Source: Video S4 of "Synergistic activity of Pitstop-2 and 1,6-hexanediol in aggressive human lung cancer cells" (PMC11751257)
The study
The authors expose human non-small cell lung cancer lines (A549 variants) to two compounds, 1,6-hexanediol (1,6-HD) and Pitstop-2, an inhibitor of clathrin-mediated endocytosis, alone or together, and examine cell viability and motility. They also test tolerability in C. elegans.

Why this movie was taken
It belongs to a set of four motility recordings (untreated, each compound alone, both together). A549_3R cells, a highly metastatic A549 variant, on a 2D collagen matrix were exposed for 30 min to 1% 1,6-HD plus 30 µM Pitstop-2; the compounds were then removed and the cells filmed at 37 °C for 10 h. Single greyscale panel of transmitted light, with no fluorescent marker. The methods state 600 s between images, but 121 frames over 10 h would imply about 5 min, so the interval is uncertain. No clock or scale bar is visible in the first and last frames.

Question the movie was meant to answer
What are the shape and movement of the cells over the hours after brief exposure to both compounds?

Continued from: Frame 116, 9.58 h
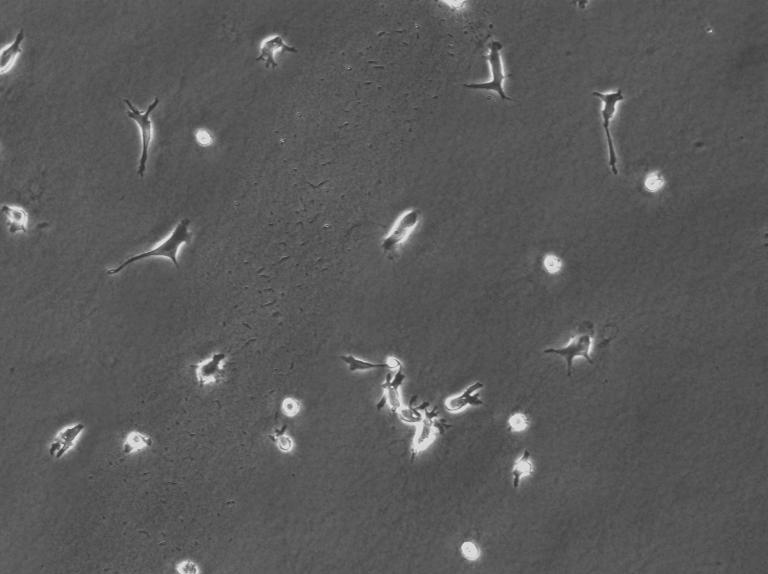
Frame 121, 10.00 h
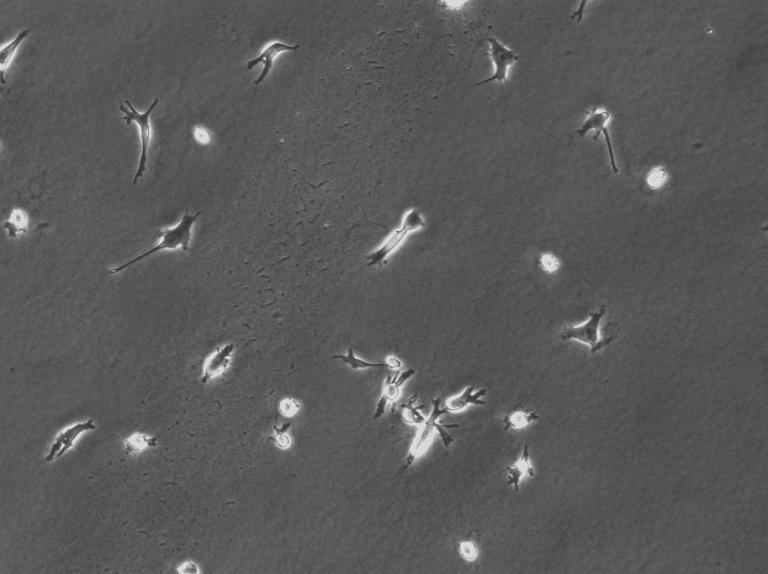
These attached cells end the recording still able to reset grip within minutes, but most have travelled little. The right-hand cell's lobe did not take the lead, as I suggested: the cell bent into a crescent, contracted almost to a ball by 9.83 h, then regripped as a triangle by 10.00 h. The upper-right cell collapsed its fork by 9.75 h and sent new processes sideways while its thin tail held. The tethered cell also never freed its tip, which crept less than one cell diameter after about 4.5 h, so slow rear release remains a likely brake; even so, its body ends about seven diameters from its start, more than half of that gained before the tether formed.

Others gained grip: the central cell stretched into a long bar with a broad foot, mostly by 9.83 h, and the clump's lower cell lengthened with branching arms, still undivided. A round cell right of the clump sprouted processes late, leaving about five unspread.

Most cells have thus shown working adhesion and contraction. The presumed untreated field was spread from its first frame, so this slow, uneven spreading looks more like recovery after 1,6-HD than ordinary behaviour, but unmatched plating times and single fields leave that unproven, and the unspread cells' viability remains unknown.

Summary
These A549_3R cells move by cycling between gripping collagen, pushing out processes, contracting and releasing old adhesions, probably through integrins, actin and myosin. At 0.00 h about twenty cells were round and only four were clearly spread. Recruitment was strikingly uneven: one cell began flattening within about 5 min, another near 3.5 h, and others around 9 h, leaving about five unspread at 10.00 h.

Attached cells repeatedly changed balance between spreading and contraction. The cell between the left edge and the clump was nearly round by about 3.0 h but three-armed again by about 3.5 h, so rounding was reversible. Some cells completed steps after abrupt rear release, including the left-edge cell by 2.92 h and the central cell around 7.5-7.7 h. Fronts rarely lasted: the right-hand cell's ruffled fan at 8.58 h had become a two-ended spindle by about 9.00 h. The clump loosened while its members made intermittent contacts. Two round cells that met at the centre by about 1.4 h showed only one outline by 6.5 h. These times assume about 5 min per frame; 10 min would double them. The presumed untreated file has 61 frames, as 10 min over 10 h predicts; this one has 121, so the doubt remains.

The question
This movie answers the question well for shape and movement, and partly for the effect of treatment. Most cells begin round (0.00 h), gradually become spindles, triangles or branched stars (3.17 and 5.83 h), and are mostly spread by 10.00 h. Movement is mainly turning, stretching and retracting in place. Most cells end within about three cell diameters of their start, but the left-edge and upper-left cells travelled about four to five diameters by 4.0 h and ended about seven and five away.

The companion recordings, matched to conditions only by file order, help. Most cells in the presumed untreated and Pitstop-2 fields are flat or elongated from the first frame, while most with 1,6-HD alone start compact, so the rounding goes with 1,6-HD. Rough tracking gives median net shifts over each file of about 2.2 diameters untreated, 0.5 with 1,6-HD, 1.5 with Pitstop-2 and 1.3 here, assuming equal magnification; it drops cells that are lost and rests on one field each. There is no sign here that the combination moves less than 1,6-HD alone. The respread cells were alive, with working adhesion and contraction. Unmatched plating times still allow slow attachment, and clathrin uptake, condensates and the viability of unspread cells are not shown.

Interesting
1. One cell near the left edge held its trailing tip from about 4 h to the end, the tip creeping less than one cell diameter, while its front repeatedly reshaped and its advance slowed. Slow adhesion disassembly, perhaps from lingering loss of integrin uptake, could explain it. The persistence is clear; the cause is a guess from one cell, and long thin tails also appear in the presumed untreated field. Image paxillin and integrin uptake live, and compare tether lifetimes across the four conditions.

2. Neighbouring cells began spreading hours apart. They may differ in drug damage, cell-cycle stage or receptor levels; at 1%, 1,6-HD also impairs kinases and phosphatases in vitro [PMC7948595]. The asynchrony is certain, its source unknown. Combine a viability dye and transferrin uptake with each cell's spreading time, including untreated cells.

3. No clear division was seen here, whereas the presumed untreated field shows cells rounding, splitting into two and respreading. Treatment or recent detachment could delay the cycle; Pitstop-2 is known to arrest dividing HeLa cells in metaphase [PMC3567983]. Confidence is low: the sample is small and cells leave the field. Test with FUCCI reporters, EdU and longer filming.

4. The two cells that met at the centre could have overlapped, fused, or lost one partner to engulfment or death. The loss of one outline is visible; its cause is not. Membrane and nuclear labels in different cells would tell these apart.

